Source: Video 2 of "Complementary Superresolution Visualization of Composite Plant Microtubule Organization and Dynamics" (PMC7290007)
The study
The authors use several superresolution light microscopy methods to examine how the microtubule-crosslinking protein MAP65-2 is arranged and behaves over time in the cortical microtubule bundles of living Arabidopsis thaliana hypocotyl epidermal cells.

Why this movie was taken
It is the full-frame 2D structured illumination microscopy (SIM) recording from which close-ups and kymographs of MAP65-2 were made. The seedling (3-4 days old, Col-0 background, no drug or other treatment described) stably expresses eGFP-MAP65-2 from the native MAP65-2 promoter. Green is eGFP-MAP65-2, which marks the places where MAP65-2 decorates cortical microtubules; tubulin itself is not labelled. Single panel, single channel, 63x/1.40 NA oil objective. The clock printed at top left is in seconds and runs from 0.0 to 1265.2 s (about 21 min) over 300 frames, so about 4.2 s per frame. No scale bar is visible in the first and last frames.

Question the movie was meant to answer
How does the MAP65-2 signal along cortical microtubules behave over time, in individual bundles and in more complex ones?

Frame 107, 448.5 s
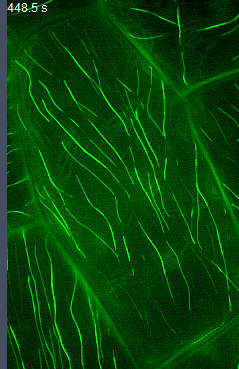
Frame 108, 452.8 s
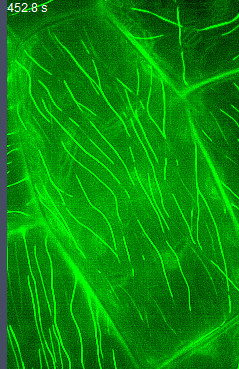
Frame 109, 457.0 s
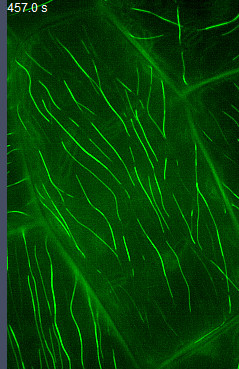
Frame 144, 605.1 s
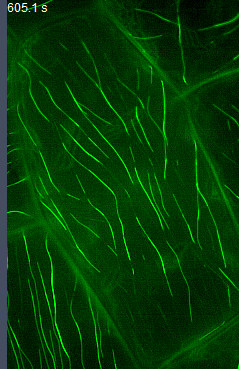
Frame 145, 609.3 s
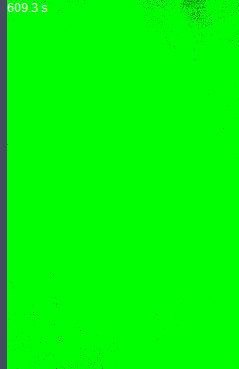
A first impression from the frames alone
A bundle rebuilds its lost stretch several times, then switches permanently to another track. Seen: the stretch past the bend is lost and rebuilt early in the movie. After the break at about 343 s the cut-off piece dwindles, and the bundle then grows straight on, joins the former side branch by about 570 s, and still follows that route at the end. Inference: while a guide microtubule survives, regrowth repeats the old path. When the guide is also lost, the growing end continues straight until it meets another track, so path memory would reside in the surviving partner rather than in the membrane or wall. The loss of the guide is not visible because tubulin is unlabelled.

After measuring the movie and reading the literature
A microtubule bundle drops one branch for another
In one living plant cell, a bundle marked by a crosslinking protein twice lost and remade the same curved stretch, then lost it for good and joined a neighbouring branch it had already touched earlier; the movie cannot tell whether losing a hidden guide microtubule caused the change.

The decisive test, whether tubulin remained in the gaps, cannot be made here because tubulin is unlabelled. The two-colour movie offers only four to seven comparable refilled gaps, too few to decide. What follows concerns one bundle in one cell.

Green marks MAP65-2, which links neighbouring microtubules. A gap therefore means lost overlap, not necessarily a lost microtubule, as the source paper notes.

The described sequence is real. Drift is below one pixel and the spoiled frames do not produce it. The stretch beyond the bend broke three times. Two breaks were repaired, by about frames 24 and 59, along the old curve to within half a pixel; the third, from frames 80-82, was permanent. The cut-off piece was nearly gone by frame 101. At frames 105-111 the bent stub was lost too. The bundle then grew straight and met the neighbouring branch at frames 135-136, where it stayed.

The explanation is harder to judge. In three of three gaps the bundle's own tip stood still, and in two of two repairs the gap was closed from the far side. So the tip that later grew straight had not itself been seen to repeat the old path. Against reading too much into this, during the second repair an outward-facing end, starting on a detached island, also remade the old curve. It crossed a stretch with no measurable signal and did not stray from the old line. That fits a hidden partner acting as a track, which is half of the first reader's idea. The other half, that losing the partner caused the switch, is untested and rests on one event.

Two results weaken it. Refilled and abandoned gaps are equally dark, although the measure detects a faint filament nearby. And the destination was not fresh: the branch was decorated up to the bend in 98% of the track at frames 4-25 before drawing back. The switch restored an earlier contact by a straighter line.

The best account is ordinary growth and shrinkage of overlapping microtubules followed by shallow-angle joining, a behaviour already summarised in print. My growth and shrinkage rates lie in the lower part of the paper's plotted range, using a scale I estimated. The paper's boxed examples are other bundles.

Two single events remain open: a faint filament crossing the stub tip just before it was lost, and a 62% brightening of the joined stretch in one frame, against 9% upstream, which suggests sideways bundling.

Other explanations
1. First reader's causal model (guide kept means old path; guide lost means straight growth), about 30%, nested in the best explanation. For: the outward-facing end retraced the old curve through a dark stretch (1 of 1); straight growth came only after far piece and stub were both gone (1 of 1). Against: the end that later grew straight was the bundle's own tip, which had not moved in any of 3 gaps, whereas the retracing end started on a detached island, so the two cases have different starting points; residual signal does not separate refilled from abandoned gaps; the destination was an earlier track, not a fresh one. Video S1: returning gaps had more tubulin signal at 2 of 3 intervals, essentially equal at the third (one-sided p 0.10, 0.45, 0.0008; adjusted 0.03, 0.34, 0.03), with 4, 4 and 7 events and no correction for several tests.

2. Severing or displacement at a crossing, about 10%. For: a faint filament lies at the stub tip in f99-107 (0.16 and 0.15, z 2.2-2.3; gone by f109-114) as the stub is lost. Against: one event, no cut fragment seen.

3. Sideways swing onto the branch, about 5% for the main route change. For: the stub is blurred at f106, and the f137 jump. Against: upstream position moved at most 0.5 px and the straight piece extends tip-first.

4. Imaging artefact, under 2%. Frame 108 falls within the stub loss, but f106, 107 and 109 show it.

5. Memory in wall or membrane: not excluded; the refilled gaps carry no measurable signal.

Rivals overlap, so figures do not sum to 100.

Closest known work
Nearest on mechanism: PMC4715342 (opened, passages), which summarises that a growing cortical microtubule meeting another at below about 40 degrees reorients and bundles with it. Same: shallow joining to a track. Differs: no MAP65-2 overlaps, no lost-then-switched sequence. What is left as new is only this one sequence.

PMC7290007 (opened): same movie; reports growth, shrinkage and regrowth of overlaps, not the route change.

PMC3578873 (opened, passages): in vitro, MAP65-1/4 limit bundle depolymerisation and increase rescue. Same: regrowth within a bundle. Differs: in vitro; no choice of track found in the passages read.

PMC10630750 (opened, passages): in Arabidopsis hypocotyl, single tubulin-labelled microtubules can lack MAP65-6, which overlaps MAP65-2 on bundles. Relevant because a gap need not mean missing tubulin; it shows this for MAP65-6, not MAP65-2, and does not address routes.

PMC8211667 and PMC10095862 (abstracts in search results only): katanin recruitment; longitudinal lock-in model. Lucas et al. 2011 is known only through the source paper and was not read.

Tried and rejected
First, the needed tests that could not be met. Tubulin in these gaps: not labelled in this movie. Tubulin in comparable gaps of Video S1: 4-7 returning gaps, inconclusive; pixel-level differences count dependent pixels. Systematic count of route switches across bundles and movies: not done.

Rejected: my own first reading that the old path was repeated only by an end growing toward the bundle. A check shows an outward-facing end also retraced it.

Residual signal as marker of a surviving guide: no difference between gaps. The null is broad (sd about 0.12-0.19), so a weak single microtubule could be missed.

Residual on the new track just before joining: 0.06-0.08, z 0.4-0.6, not detected.

Cell-wide path reuse as proof of memory: rejected, because many bundles probably never left their lines (inference). The early map in a check spans f1-120 and includes some of the new growth.

Searches on track re-use found nothing closer; search covers titles and abstracts only.

